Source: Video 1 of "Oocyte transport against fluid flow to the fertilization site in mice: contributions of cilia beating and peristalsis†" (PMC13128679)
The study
The author exposes the ovary and oviduct of anaesthetised ICR female mice, 10-11 h after hCG injection, in a chamber circulated with warm buffer (37°C), and tests what oviductal fluid flow, muscle contractions (peristalsis) and beating cilia each do in oocyte transport.

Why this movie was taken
It is the basic, untreated observation, with no inhibitor of peristalsis or cilia. A cumulus-oocyte complex (COC), fixed with glutaraldehyde and stained with hematoxylin so that it shows as a dark spot through the oviduct wall, is released from a glass capillary onto the fimbria through a slit in the bursa membrane. Single-panel, colour, real-tissue view; the COC has no motility of its own. Labels in the frames mark the ovary, fimbria, COC, uterus and, later, the lower ampulla (the fertilization site). At least part of the movie is marked as played at 4× speed; no clock or scale bar is seen in the frames supplied.

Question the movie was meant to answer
How does a COC behave after it is placed on the fimbria of an untreated oviduct, and how does its position change over time, if at all?

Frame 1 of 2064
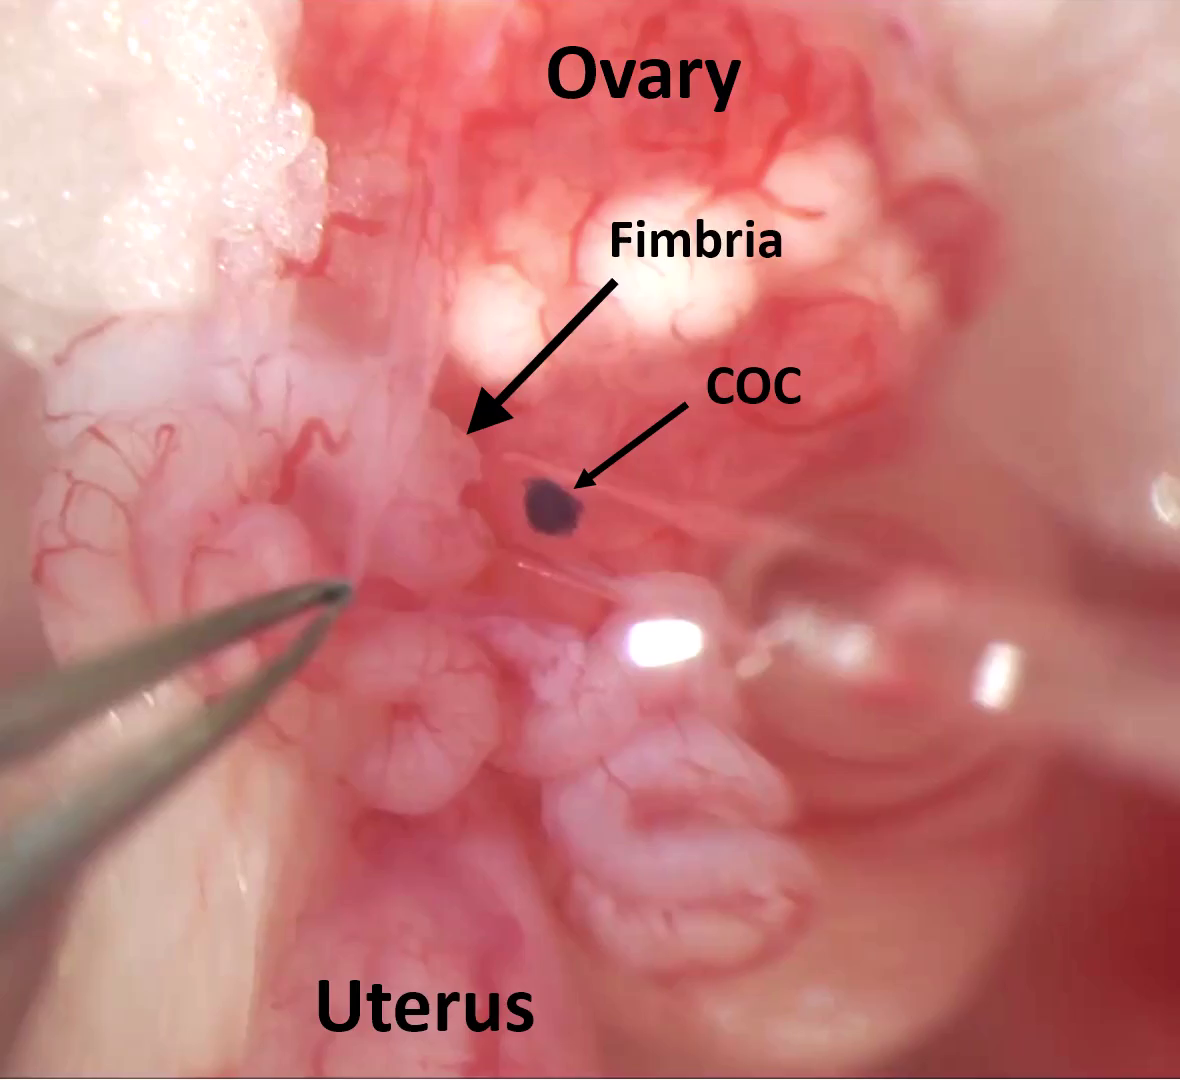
The mouse oviduct takes up ovulated eggs through its fimbria, the ciliated, funnel-like fringe that opens toward the ovary inside the bursa, and passes them into the ampulla, where fertilization occurs. Three forces could carry the egg: multiciliated epithelial cells sweeping the sticky cumulus matrix, smooth muscle in the wall squeezing the tube, and flow of luminal fluid made by secretory epithelium. In other work, ciliary contact with the cumulus matrix is important for pickup at the fimbria. This animal is at 10–11 h after hCG, close to the expected time of ovulation, so its oviduct should be hormonally primed for pickup. The fixed, stained COC cannot move itself, so any travel must come from the oviduct or from delivery by the capillary; fixation may also alter how well its matrix sticks to cilia.

At this moment transport has not begun. The COC, a compact dark mass, lies at the fine capillary tip in the gap between ovary and fimbria, while forceps appear to hold the slit bursa membrane open. The coiled oviduct is intact, and its filled surface vessels suggest that it is still perfused. A single frame cannot show whether cilia or muscle are active.

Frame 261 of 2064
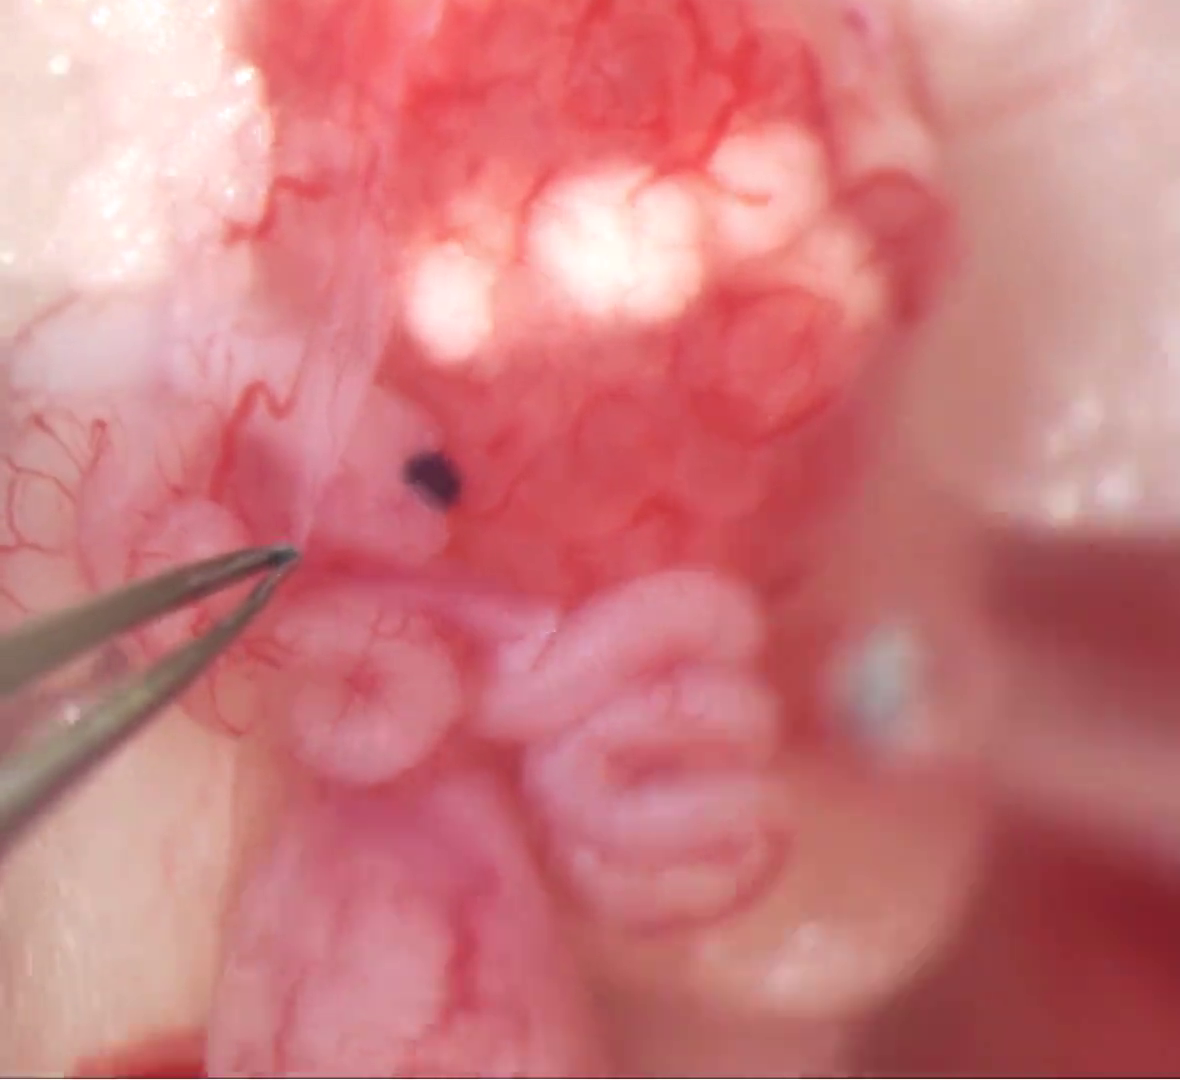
The fimbria has now taken hold of the COC, but has not visibly carried it into the tube. The capillary makes the first step: with its mouth almost at the fimbrial rim, the COC slips forward out of the glass and lands on the fimbria about two of its own lengths away, within a few frames and while the glass hardly moves. Expelled fluid is the likeliest cause of so sudden a jump, so this is delivery rather than oviductal transport, although a ciliary current at the rim could have helped. As the glass then backs away and finally leaves the bursa, the COC stays at the rim instead of following it, which shows that the fimbrial surface retains it.

The hold is probably adhesion between cumulus matrix and the ciliated epithelium; in other mammals, matrix sticking to ciliary tips comes before the egg is swept inward. Passive stickiness of the fixed matrix, or confinement by fluid and bursa membrane, could also hold it. The COC becomes angular, with its inner end pointing into a notch between fimbrial lobes, as if it settles there. Relative to the neighbouring coils it hardly advances, and they show no clear travelling constriction.

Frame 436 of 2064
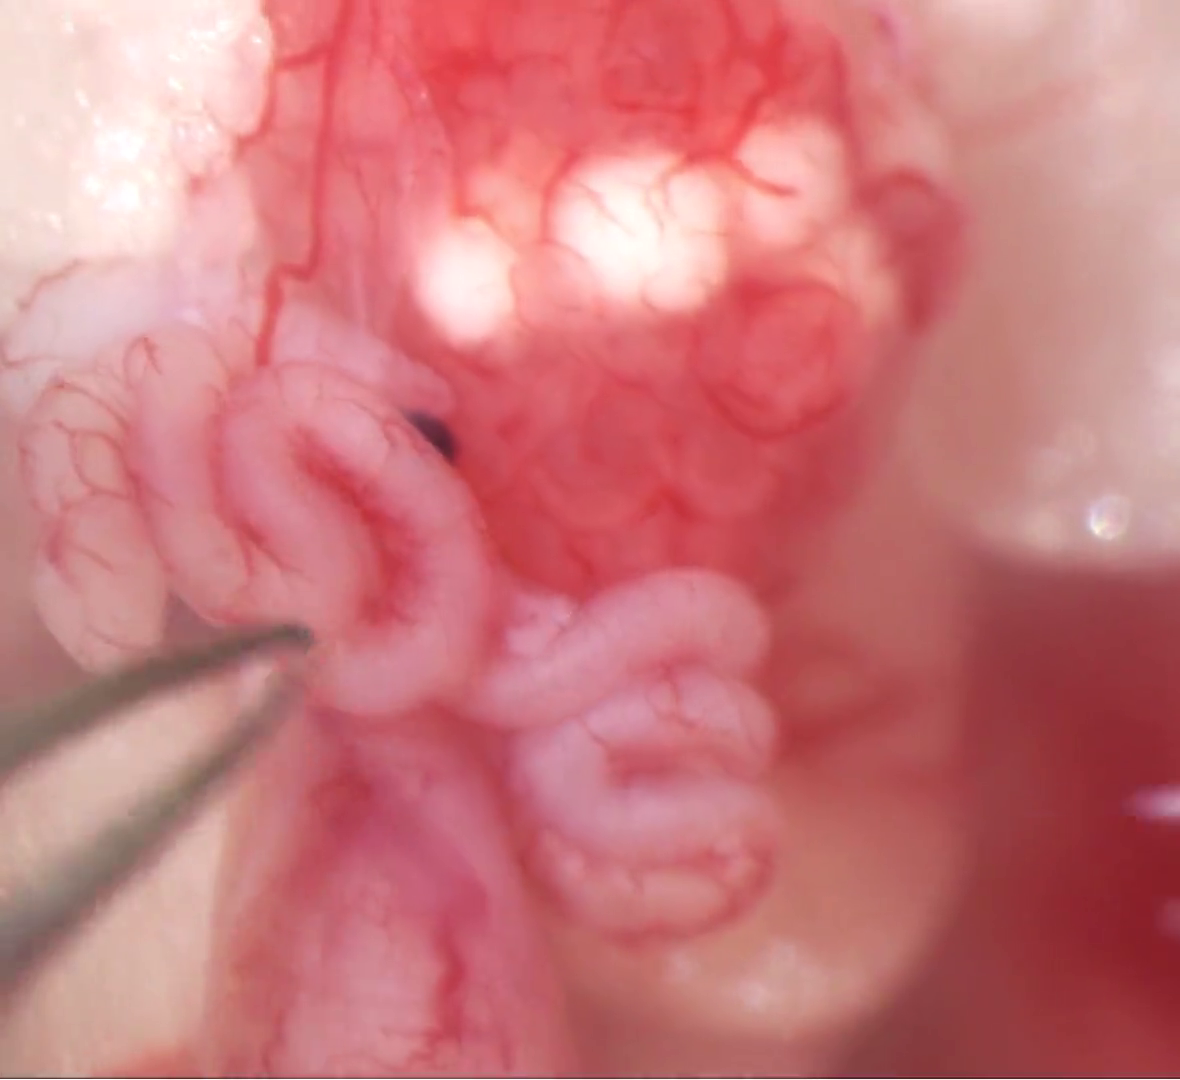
The fimbria keeps hold of the COC and now probably begins to take it in, though only at its leading end. While the forceps hold the bursa membrane steady, the COC stays in the same notch of the rim, well after the capillary has gone. Its outer part remains dark and sharp, but its inner end, evenly dark at first, turns paler and blurred over the later part of this hold, as expected if that end is sinking beneath fimbrial tissue toward the tube's opening. Ciliary pull on the sticky matrix is the likely cause, because the forceps are still and no contraction ring is seen. A slight tilt or a fold closing over the COC could give part of the same look. Most of the complex is still outside.

The large change comes late and is mechanical: the forceps open, release their grip and shift, and the upper oviduct loops swing over the fimbria. The loops are tethered by flexible mesosalpinx, so they can be repositioned as a unit; this is not peristalsis, and no travelling constriction is evident. The COC now looks smaller because a loop partly covers it, so that late loss of outline is not itself evidence of entry.

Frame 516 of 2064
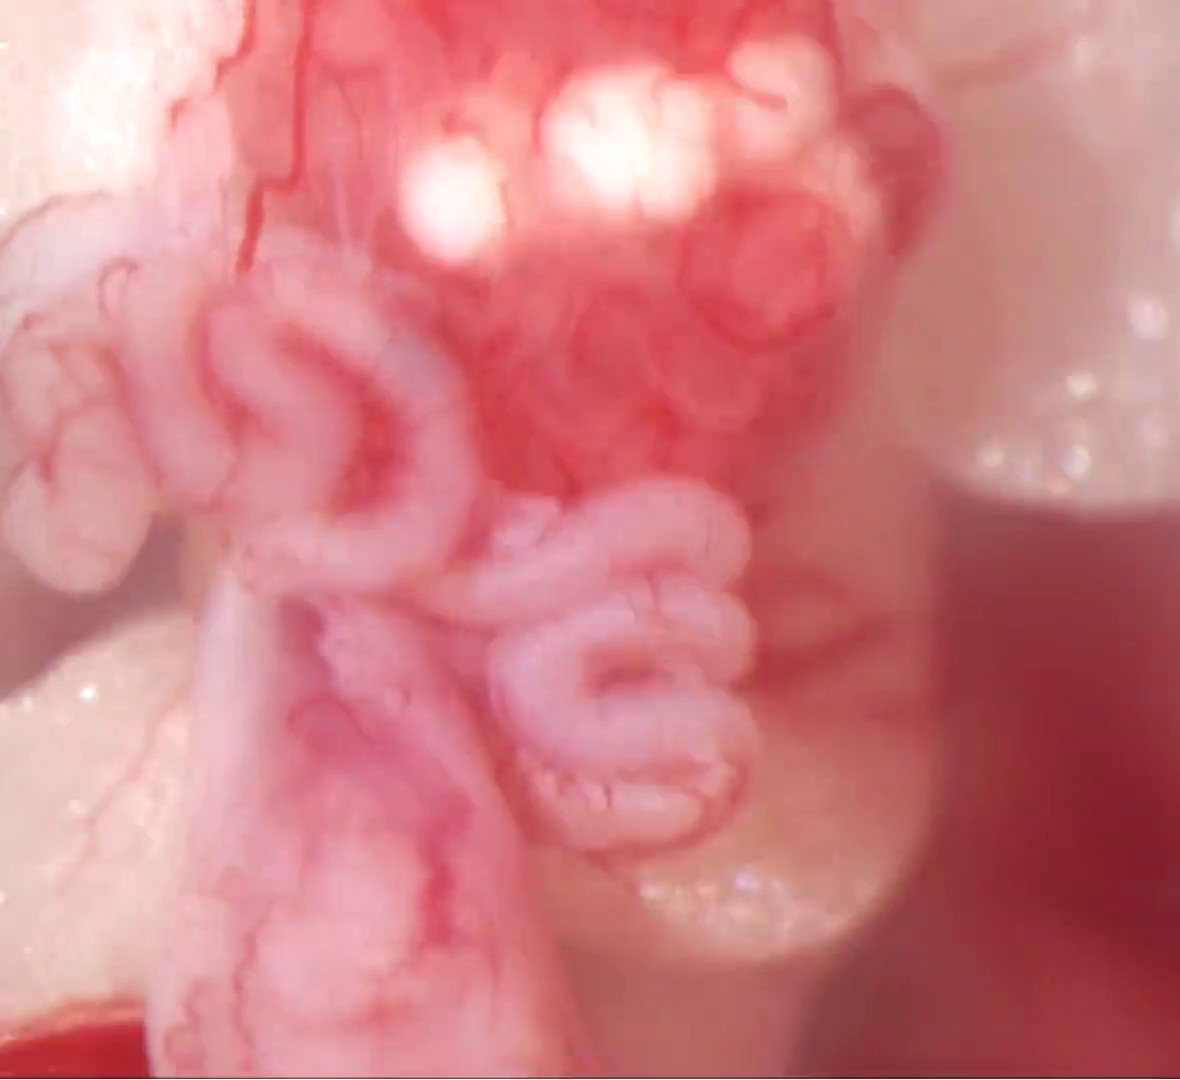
The fimbria holds the COC at its mouth through this handling, with the inner end apparently already tucked in, and then the complex goes out of sight. The forceps spread the upper loops and expose more of the COC at the same rim. Its outer end is dark and bare, while its inner third is pale blue-grey and merges into the fimbrial tissue, as if seen through it. That strengthens the reading of partial entry, although the outer end has not been drawn in.

Once the instrument lets go, the loops settle back into nearly their former coils, as expected if the mesosalpinx and tube wall recoil elastically. The COC shrinks to a sliver beside the loop facing the ovary and then vanishes, leaving at most a faint grey tint there. The loop is moving over it at the time, so its disappearance is best explained by covering rather than by sudden entry. The whole ovary and oviduct shift together and lose focus twice, probably with the animal's breathing; the first shift also nearly hid the COC, which then reappeared. No travelling constriction is evident, so muscle is not seen to act, and ciliary pull is inferred rather than visible.

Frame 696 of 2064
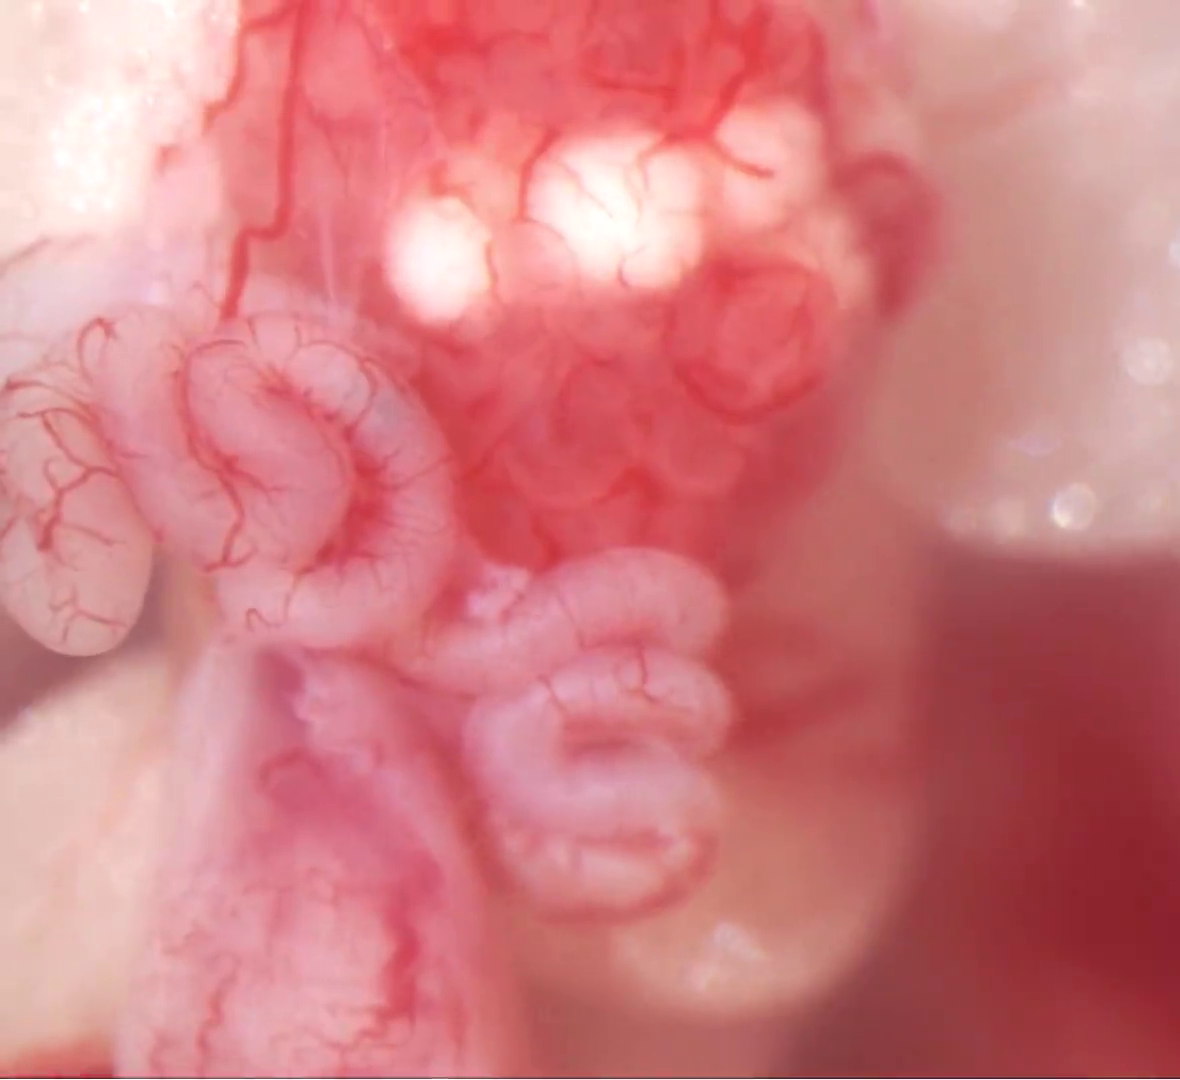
The oviduct shows no clear COC transport in this interval. The tube keeps the same coil shape and calibre with no travelling constriction, so any muscular activity here is too weak or too brief to resolve. The ovary, oviduct and surrounding tissue shift together and go in and out of focus, which fits breathing moving the whole tract rather than peristalsis of its wall. When the coils are sharp, fine vessels stand out along their walls; this is better focus, not a rise in blood flow.

The loop facing the ovary carries a faint, blue-grey shadow where the COC disappeared. Because the COC was last seen slipping under this same loop, the shadow is probably the hematoxylin-stained complex lying at the fimbrial mouth beneath it, seen through the overlying tube, rather than a complex inside that loop. The shadow keeps its place and strength whenever the vessels are sharp, so the complex makes no measurable progress here. Its inner end may already be in the opening, but ciliary action and adhesion cannot be separated.

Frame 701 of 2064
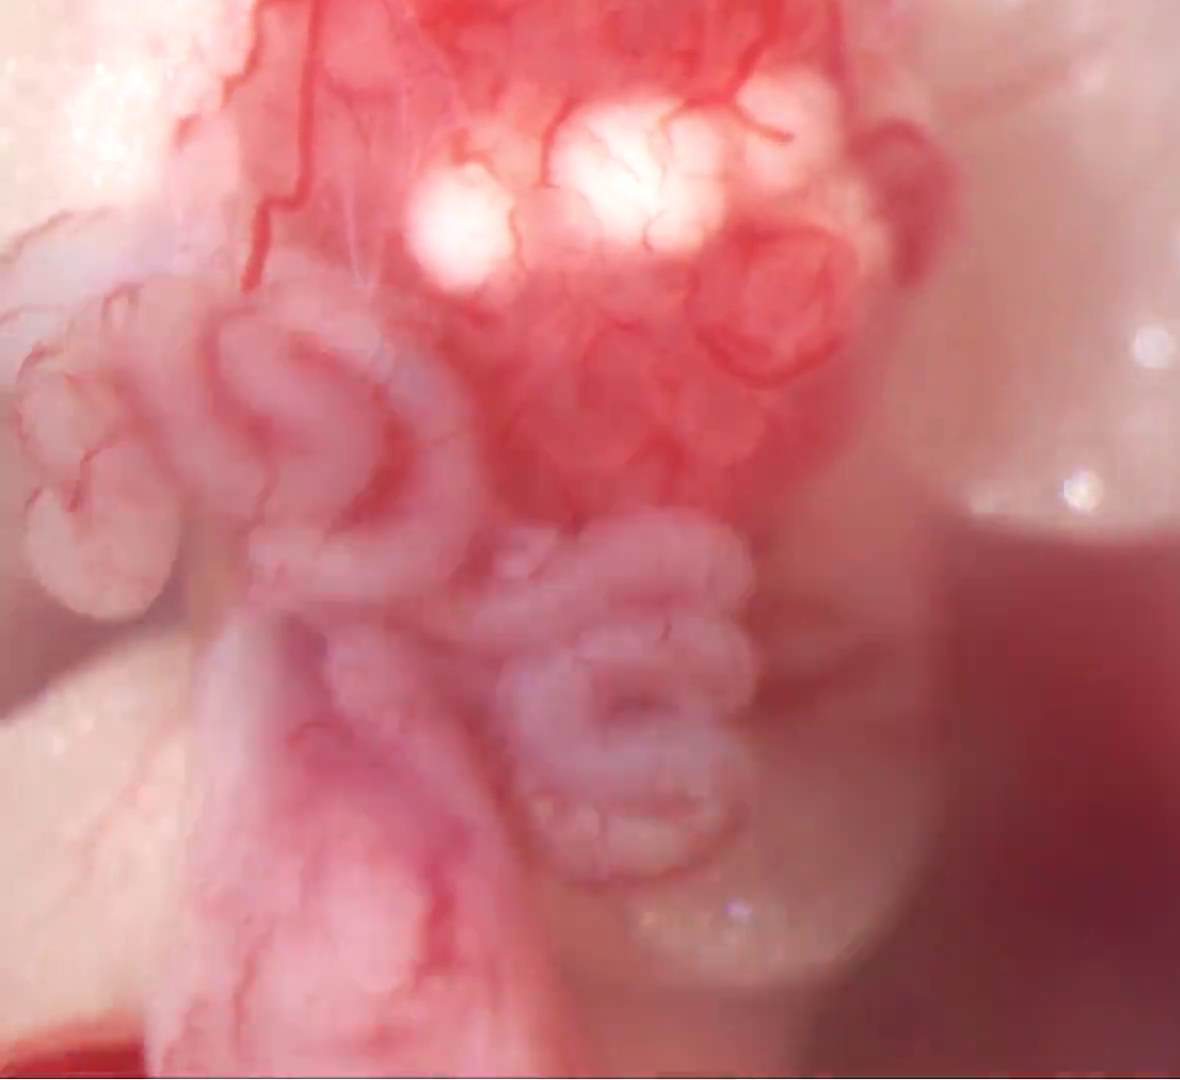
The oviduct shows no COC transport over these few frames; the whole tract is moved passively, most likely by a breath. Ovary, upper coils, lower coils and uterine horn shift together in the same direction by a similar amount, and the coils lose focus as they move. Peristalsis would instead narrow one segment of the tube and pass that narrowing along to its neighbours, and no loop does this. The space between the lower loops looks slightly more open, but the loops keep their calibre, so tilt and blur explain it better than muscle relaxing or contracting.

The faint shadow in the outer loop facing the ovary, the possible COC, can no longer be made out. Because the fine wall vessels fade in the same loop, its loss reflects defocus and is not evidence that the complex has moved on. Its position, and any ciliary pull on it, remain unresolved.

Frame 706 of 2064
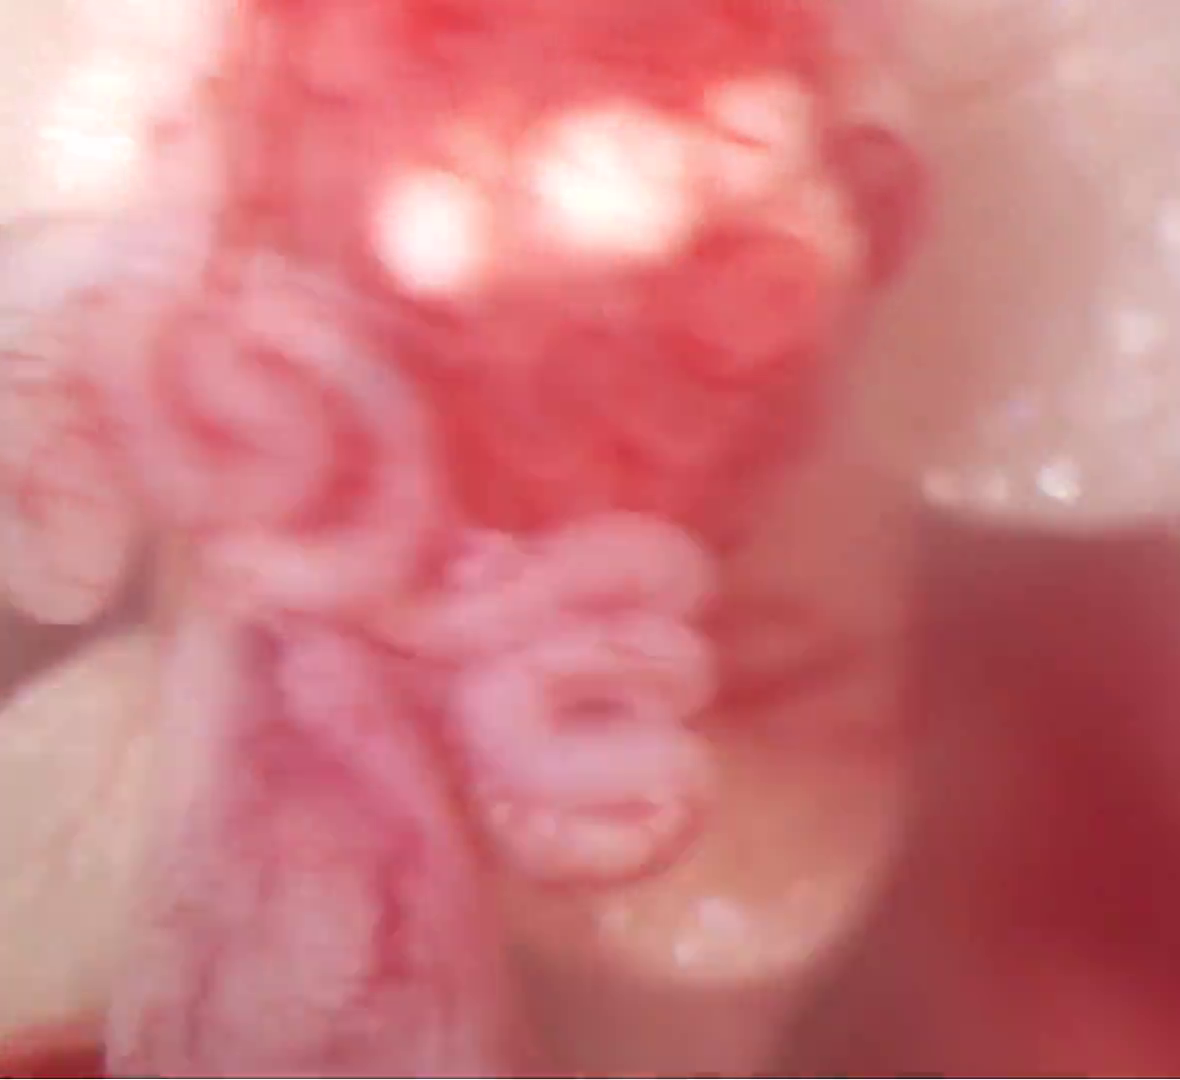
The oviduct again shows no transport of its own; it is being carried along with everything around it. Ovary, upper coils, lower coils, uterine horn and even the neighbouring tissue move the same way by roughly similar amounts, in a continuation of the previous shift. Breathing remains a likely cause, but because the surroundings move too, a repositioning of the animal or the view fits equally well. Muscle contraction in the tube wall would have narrowed one loop relative to the next, and the coils keep their order and approximate calibre.

The lower loops and uterine horn look pinker, but so does the field in general as it blurs, so this is not evidence of vasodilation. The wall vessels and the faint shadow suspected to be the COC cannot be resolved in the loop facing the ovary. The complex may still be held near the entrance or already inside; this interval cannot tell, and it says nothing about ciliary activity.

